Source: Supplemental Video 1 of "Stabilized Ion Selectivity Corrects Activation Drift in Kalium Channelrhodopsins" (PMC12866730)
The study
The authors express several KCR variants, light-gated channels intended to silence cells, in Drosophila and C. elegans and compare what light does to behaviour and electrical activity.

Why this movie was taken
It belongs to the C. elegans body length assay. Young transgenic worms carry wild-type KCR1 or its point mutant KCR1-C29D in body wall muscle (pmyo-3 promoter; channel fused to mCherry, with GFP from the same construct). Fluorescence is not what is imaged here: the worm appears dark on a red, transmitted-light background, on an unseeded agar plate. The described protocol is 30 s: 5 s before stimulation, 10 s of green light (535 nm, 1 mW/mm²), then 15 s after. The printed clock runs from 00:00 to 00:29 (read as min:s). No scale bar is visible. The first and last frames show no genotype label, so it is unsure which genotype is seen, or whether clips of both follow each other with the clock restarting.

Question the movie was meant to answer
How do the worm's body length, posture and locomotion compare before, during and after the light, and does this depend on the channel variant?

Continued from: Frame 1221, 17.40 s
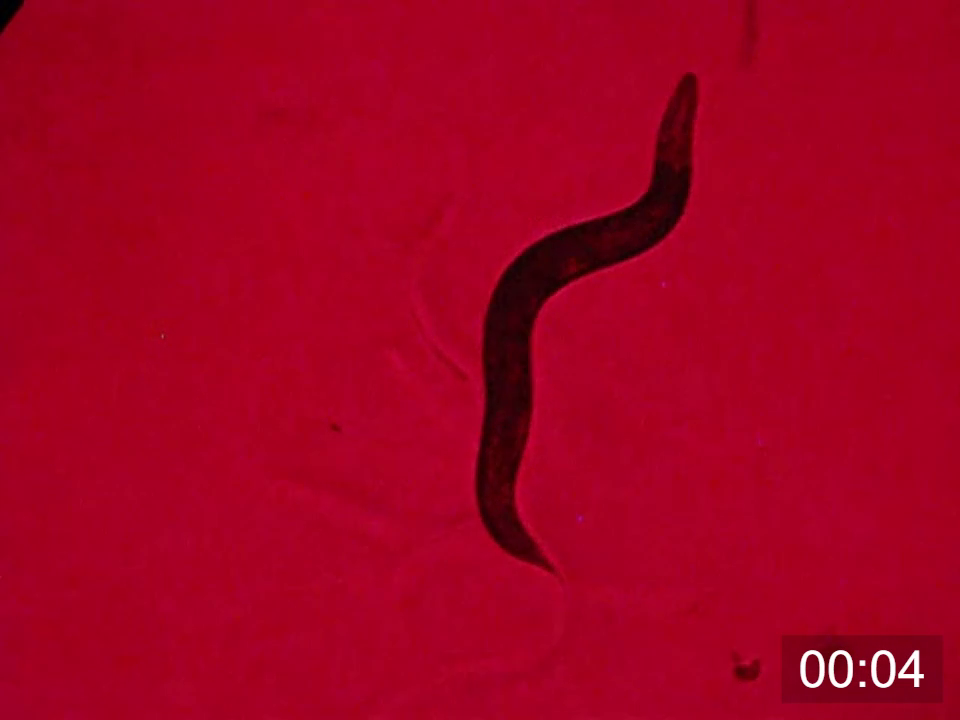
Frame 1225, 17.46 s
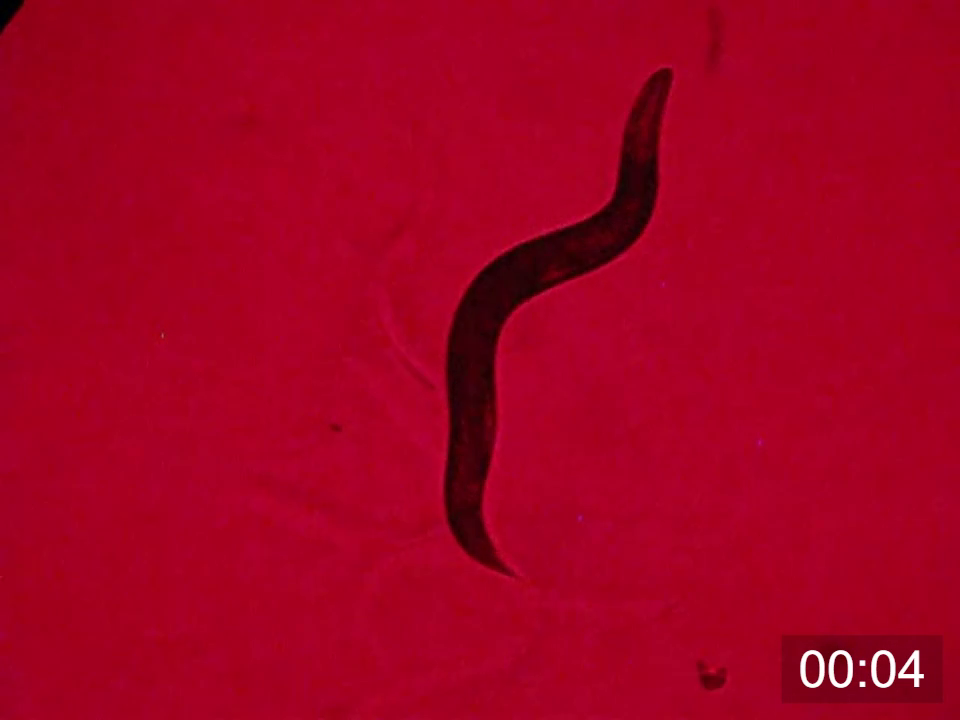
The C29D worm keeps crawling forward, with no light marker yet, so its muscle is still alternating under its own motor circuit. In this brief step, roughly a tenth of a second by the clip's pace, the head advances about 3% of body length past the agar tracks, which matches the speed just before. The main trunk bends stay nearly fixed on the agar, while a pale patch inside the midbody slides forward through them, confirming that the contraction wave still passes tailward relative to the body.

The head remains extended, and traced length and thickness show no change beyond measuring error. No egg has appeared. This is a very short interval, so it adds little physiology, but it shows coordinated crawling with steady muscle tone continuing late in the baseline.

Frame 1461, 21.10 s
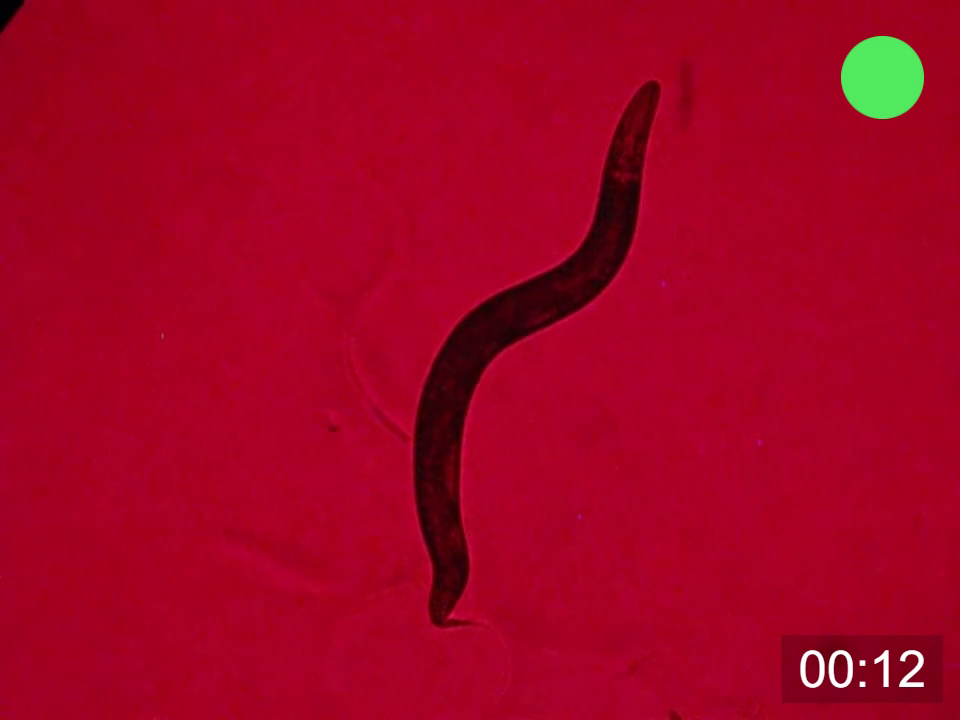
Under green light the C29D worm stops crawling and its body wall muscle appears to relax, the opposite of the first worm's sustained shortening. Crawling ends within about 0.3 s of light onset, near 00:05, as the head reaches forward by about 6% of body length against the agar tracks while the tail tip stays almost in place. Traced along its curves, the body becomes 6-7% longer in under half a second, barely slimmer, then holds that length through 00:12. That matches the strongest relaxation reported for silencing channels in this muscle, about 6% (PMC5794093). The open channel is probably holding the muscle near the potassium equilibrium potential, limiting calcium entry and contraction.

Head swings and the travelling wave cease, but much of the crawling posture remains, probably held passively by the agar's moist surface. Between 00:09 and 00:12 the hindmost body slowly shifts and folds sharply against the thin tail spike, which stays in its groove in the agar. This may be passive settling of relaxed tissue, although weak local contraction or a defecation step is another guess.

No egg appears. The contrast supports a sodium leak in the first worm, although this is only one animal per clip.

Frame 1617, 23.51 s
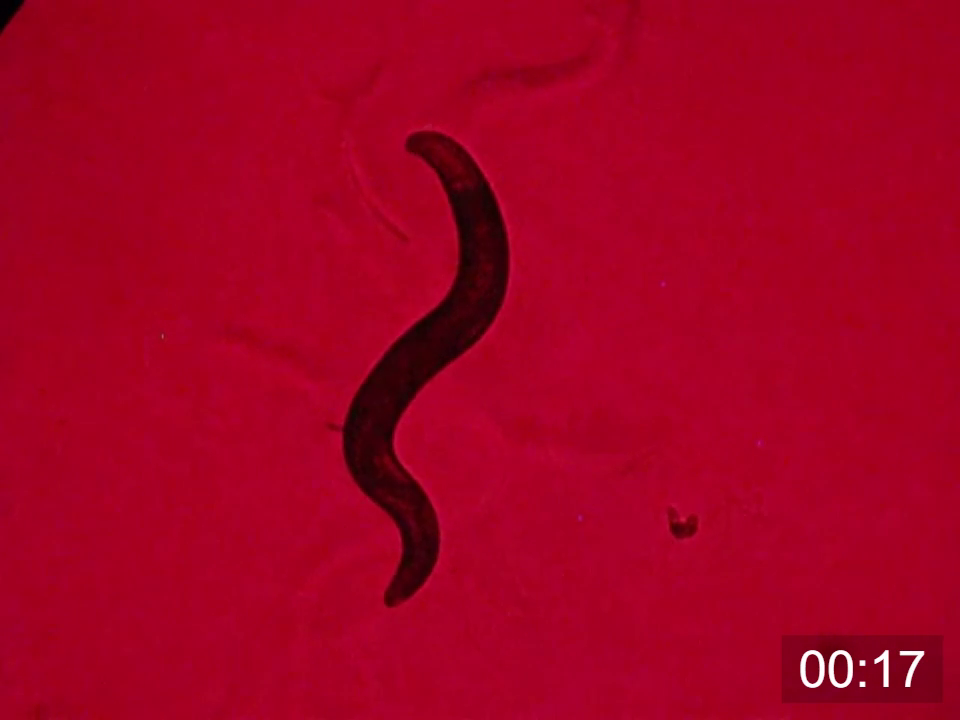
The C29D muscle regains tone within about 0.3 s of the light ending, and the worm then crawls backward, so this block also depends on the open channel and reverses quickly. Through 00:14, with the light marker still on, the worm lies arrested at its extended length. By 00:15 the marker is gone, and the head bends and draws back while the tail end barely moves, shortening the body by roughly 7%, back to about its pre-light length. Lengthening in light and shortening afterward, the mirror image of the first worm, support relaxation by potassium efflux.

By 00:16 the head hooks sharply, then swings to the other side. Measured against the agar tracks, the worm retreats about a third of its length by 00:17, leaving a fresh track where its front lay. A new tail bend holds its place on the agar as the body slides backward, so the contraction wave passes headward, probably driven by A-type motor neurons. By then the body is about 5% shorter than before light, so tone may overshoot; other silencing channels in this muscle can be followed by a slight rebound contraction (PMC5794093). Why it reverses is unclear; the light itself could be aversive. No egg appears: the dark speck entering view is agar debris.

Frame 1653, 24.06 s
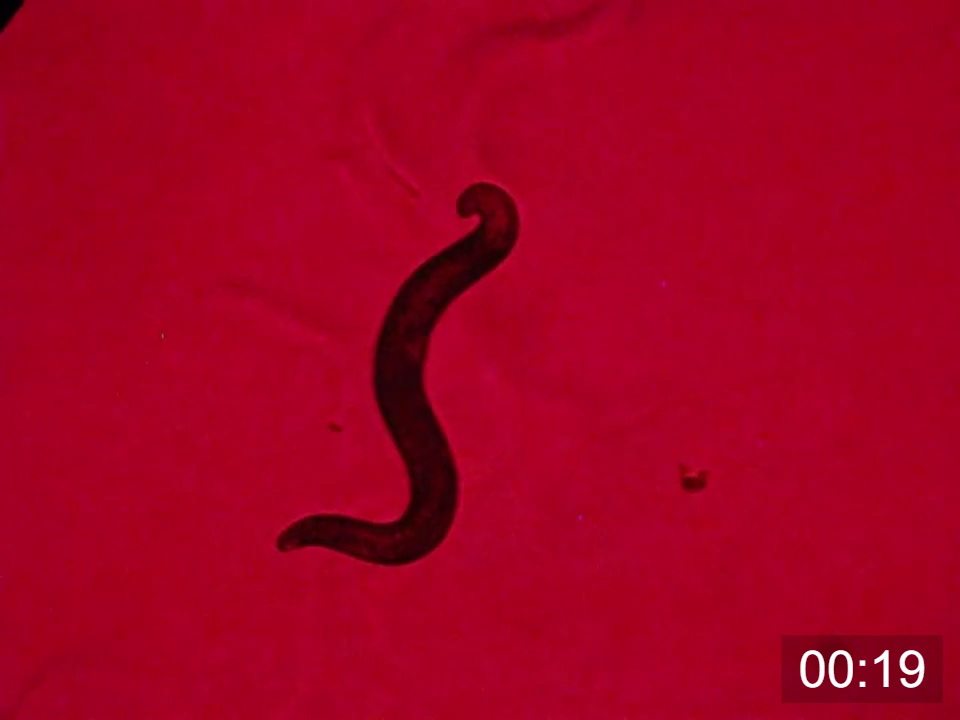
The C29D worm keeps reversing about four seconds after the light ended, so its body wall muscle can now sustain a full headward wave of contraction, not just the first recoil. Measured against the agar tracks, the tail leads and both ends move backward by about a fifth of body length. Three bends nearly hold their place on the agar while the body slides through them. The bend that lay past midbody therefore now sits near the middle, and the tail swings sideways to add a new one. This fits A-type motor neurons driving the trunk, still an inference.

The head straightens briefly, then curls into a tight hook where the first trunk bend had been. The arriving wave explains its position, but its sharpness suggests extra contraction in the head muscles. In other work, reversals often end in a deep ventral turn, so this may be the start of one.

Traced length stays about 4-5% below its pre-light value, so tone may still be slightly raised, and no eggs appear.

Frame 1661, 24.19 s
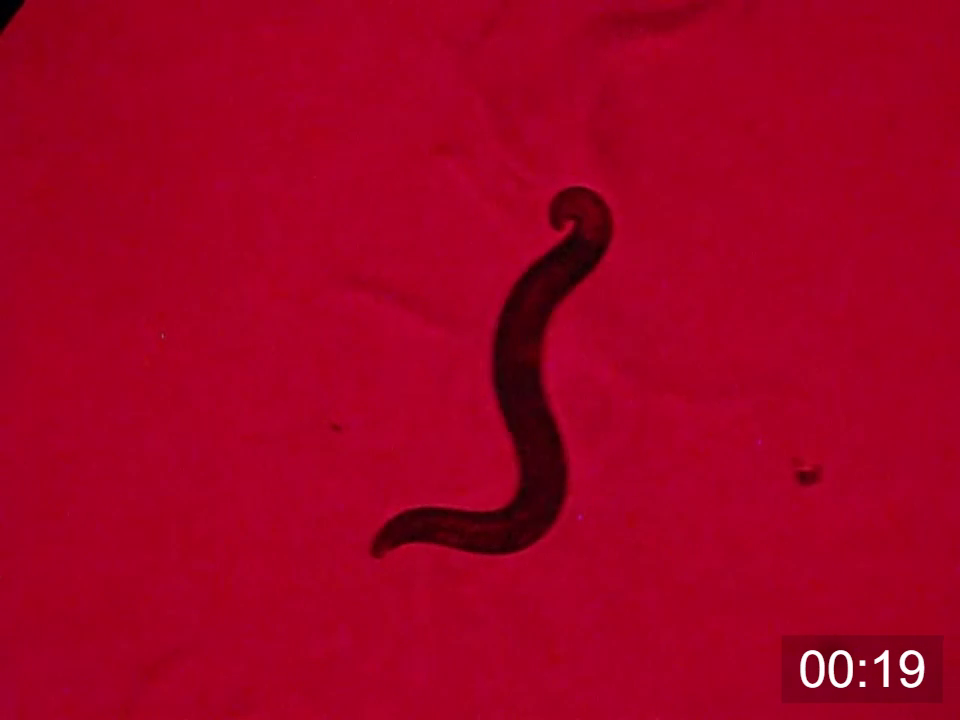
The C29D worm is still reversing, and its head muscle is tightening the hook I noted, while its trunk muscle carries the backward wave. By the clip's pace this step lasts about 0.3 s. Measured against the agar debris, the head curve and tail tip both move backward by about 4% of body length, close to the preceding speed. The trunk bends stay nearly in place while a pale patch at midbody slides tailward through them, so the contraction wave still passes headward.

At the tail, the tip swings further to one side and deepens the newest bend, as expected if A-type motor neurons start each backward bend there. At the other end, the head tip curls further inward, which suggests continued one-sided contraction. This could be preparation for a deep turn, but the head has not swept along the body and the reversal has not ended.

Traced length shows no clear change, and no egg appears.

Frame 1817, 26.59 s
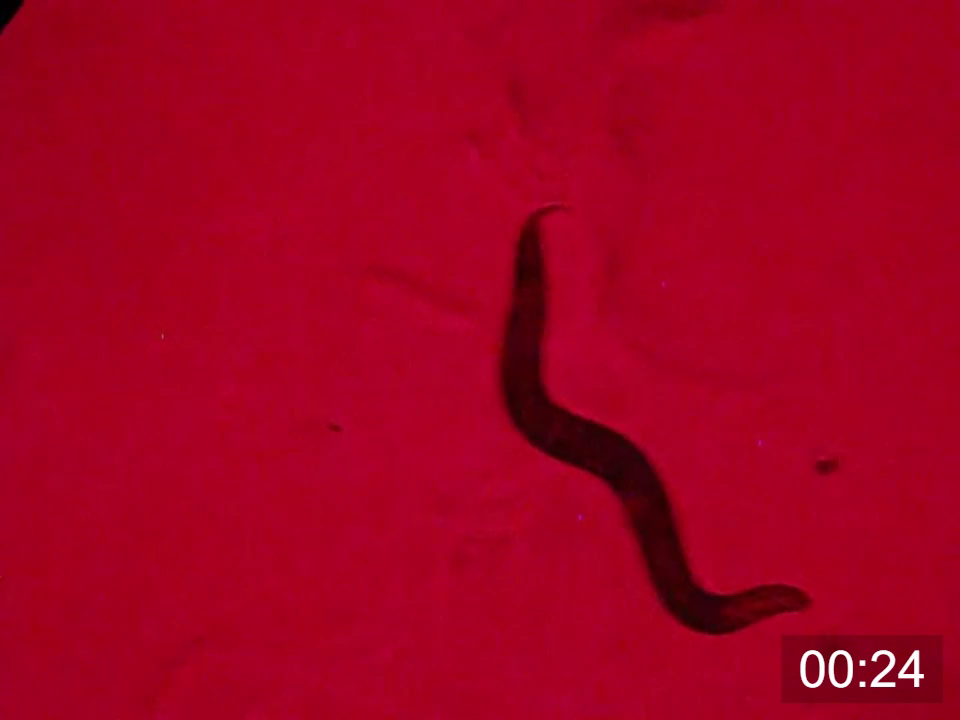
The C29D worm completes an omega turn, confirming that the tightening head hook was preparation for one: it ends its reversal and crawls forward on a new heading. By 00:20 the head has folded back along the body, and by 00:21 it reaches and crosses the tail end. The trunk follows through the loop and the tail uncurls last, by 00:24, leaving the worm's overall axis turned by more than 100°. Because the bend stays nearly fixed on the agar while passing tailward along the body, this is a forward contraction wave of exceptional depth.

In other work, SMD and RIV neurons drive such turns, usually ventrally; the bending side is not visible here. Muscle can therefore contract strongly on one side and relax again 5–9 s after light, so no lasting silencing is evident. Reversal plus turn resembles escape, but could be spontaneous. Length cannot be traced while the body loops, but once uncurled it is about 2% below its pre-light value, so the slight shortening seen during the reversal has mostly faded. No eggs appear.

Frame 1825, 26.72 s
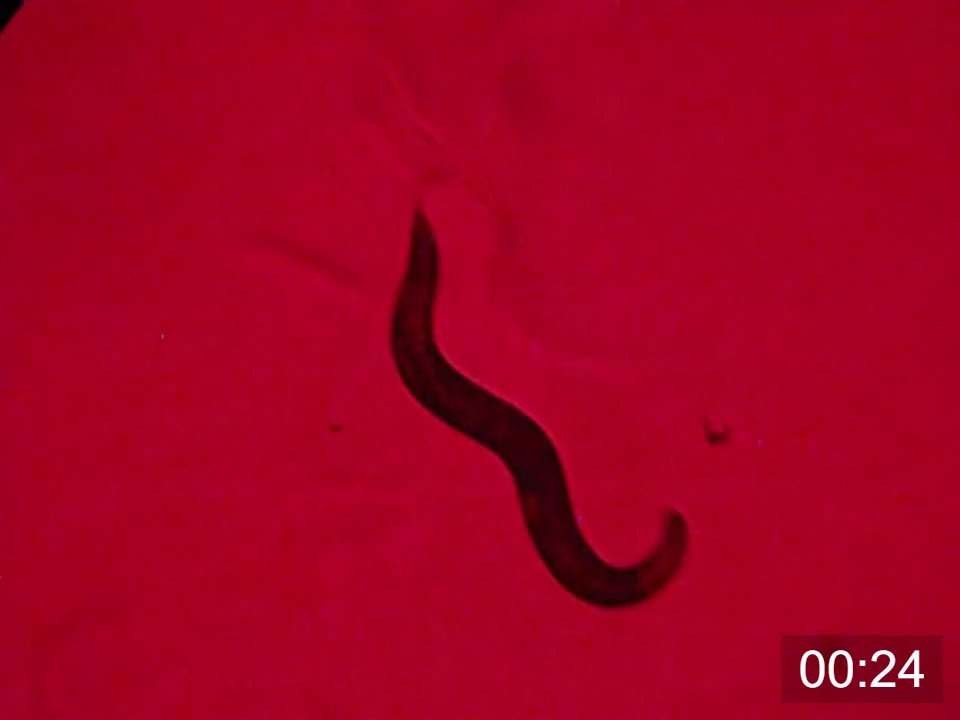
The C29D worm crawls forward on its new heading about 9 s after the light ended, so its muscle again supports both a head swing and a travelling trunk wave. By the clip's pace this step lasts about 0.3 s. Measured against the agar speck, the tail tip and a pale patch just past midbody both move forward by about 5% of body length, which is close to its average speed before light. The trunk bends nearly hold their place on the agar, so contraction still passes tailward.

The head tip, which had turned slightly outward, swings inward and deepens the first bend into a hook. Head muscle on that side therefore contracts as the other side lengthens, probably under head motor neurons such as SMD and RMD. An equally deep hook before light proved to be ordinary crawling, so this one need not mean another turn.

Traced length shows no clear change, and no egg appears.

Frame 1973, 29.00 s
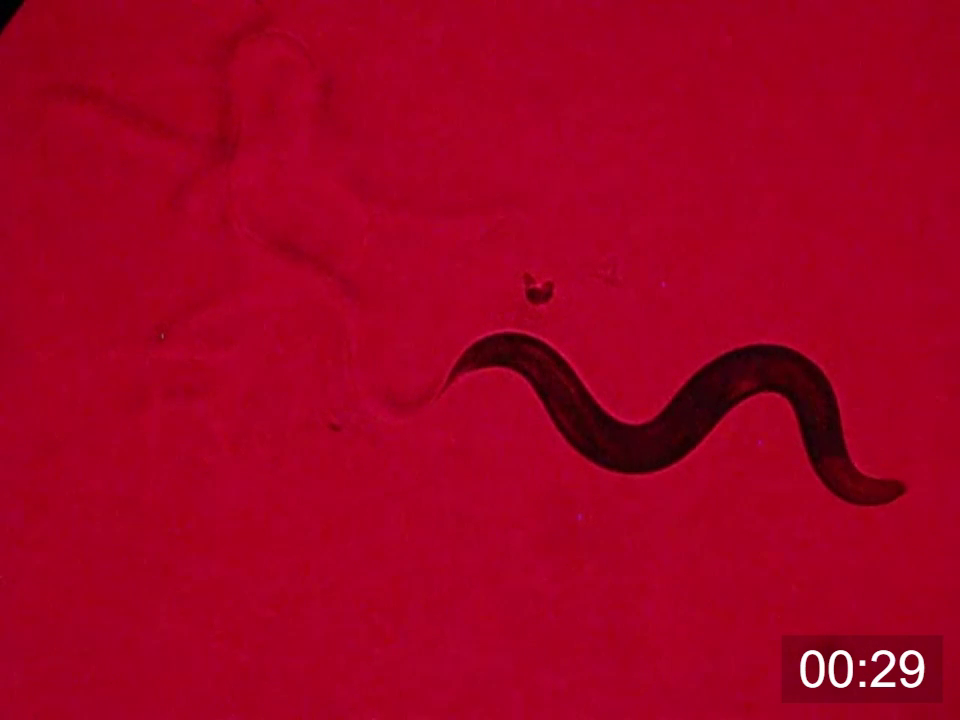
The C29D worm ends the clip crawling vigorously forward, about 14 s after the light, so its muscle has regained its full working rhythm. Measured against the fixed agar speck, it travels about 0.7 body lengths in 5 s, and nearly a full length along its winding path, close to its average speed before light. Its head swings through a cycle in somewhat under 3 s, a little slower than the 2 s cycle of its baseline. Each bend begins at the head, stays nearly fixed on the agar and reaches the tail as the body slides through it, leaving a wavy track. This fits B-type motor neurons again driving the trunk. The course curves gradually, without another reversal or omega turn. Traced length is back near its pre-light value, and no egg is left behind.

Together, the clips show reversible arrest with opposite sustained length changes: shortening and egg release with wild-type KCR1, lengthening with C29D. This supports sodium-driven excitation versus potassium-driven relaxation of muscle, but membrane voltage is unseen, and each clip shows only one animal.

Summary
Body wall muscle, working against a pressurised body, bends *C. elegans* when its two sides contract alternately and changes body length when both sides shift together. Each roughly 14 s clip covers a 30 s protocol (clock times below), and a title before each clip names the channel and says retinal was supplied.

The first worm, titled KCR1(WT), crawled forward until 00:05. Green light, marked from 00:05, stopped it almost at once. For less than a second it was about 3% longer; then it flattened its bends and shortened steadily, by about a tenth at 00:11 and an eighth by the end of light, and expelled two eggs (just before 00:11 and at 00:13). The marker was gone by 00:15; the worm then lengthened, drew back briefly, paused with its head swinging (00:19–00:21), and was crawling forward by 00:23, slowly at first.

A title at 13.82 s announced KCR1-C29D. This worm also crawled, then stopped in light, but lengthened by 6–7% within half a second and kept much of its posture. It shortened by about 7% at light-off and then slightly below its pre-light length, reversed (00:15–00:19), made an omega turn (00:20–00:24) and crawled forward vigorously by 00:29. Sodium-driven excitation and potassium-driven relaxation, respectively, would explain these opposite sustained responses.

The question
The movie answers this partly. Before, during and after light is clear within each worm: crawling, reversible arrest, then recovered crawling. Shortening and straightening with wild-type KCR1 show in the frames from light onset to 8.82 s; lengthening with retained bends in C29D shows at 21.10–23.51 s. Recovery shows at 10.74–13.76 s and 26.59–29.00 s.

Dependence on the variant is shown for these two worms but not established in general. Each condition has one worm, and no worm without retinal or without channel is shown. The sizes fit other work on this muscle, where depolarising channels shortened worms by about 13–15% and the strongest silencing channel lengthened them by about 6% (PMC5794093). Membrane voltage is unseen, so the ionic mechanism remains an inference.

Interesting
1. The wild-type KCR1 worm expelled two eggs under light, each abruptly, on bare agar, where laying is usually suppressed. Muscle contraction may have squeezed them out, or vulval muscle may have been excited directly. The release is certain, the cause only moderately likely. Counting eggs with and without retinal, and limiting expression to vulval or body wall muscle, would separate these.

2. The wild-type KCR1 worm seemed to lengthen slightly before it shortened. In other work this channel's preference for potassium over sodium falls during illumination (PMC9765531), so the muscle may relax first and depolarise later. Confidence is moderate for the length change and low for the cause. Muscle voltage recordings through a 10 s pulse, and many worms averaged at light onset, would test it.

3. Both worms moved backward after light-off, and C29D added an omega turn and a brief shortening below its starting length. This could be an escape response to light, altered proprioception during arrest, rebound excitation of the muscle, or chance. The movements are clear; the cause is a guess. Retinal-free and *lite-1* mutant worms, with many repeats, would test it.

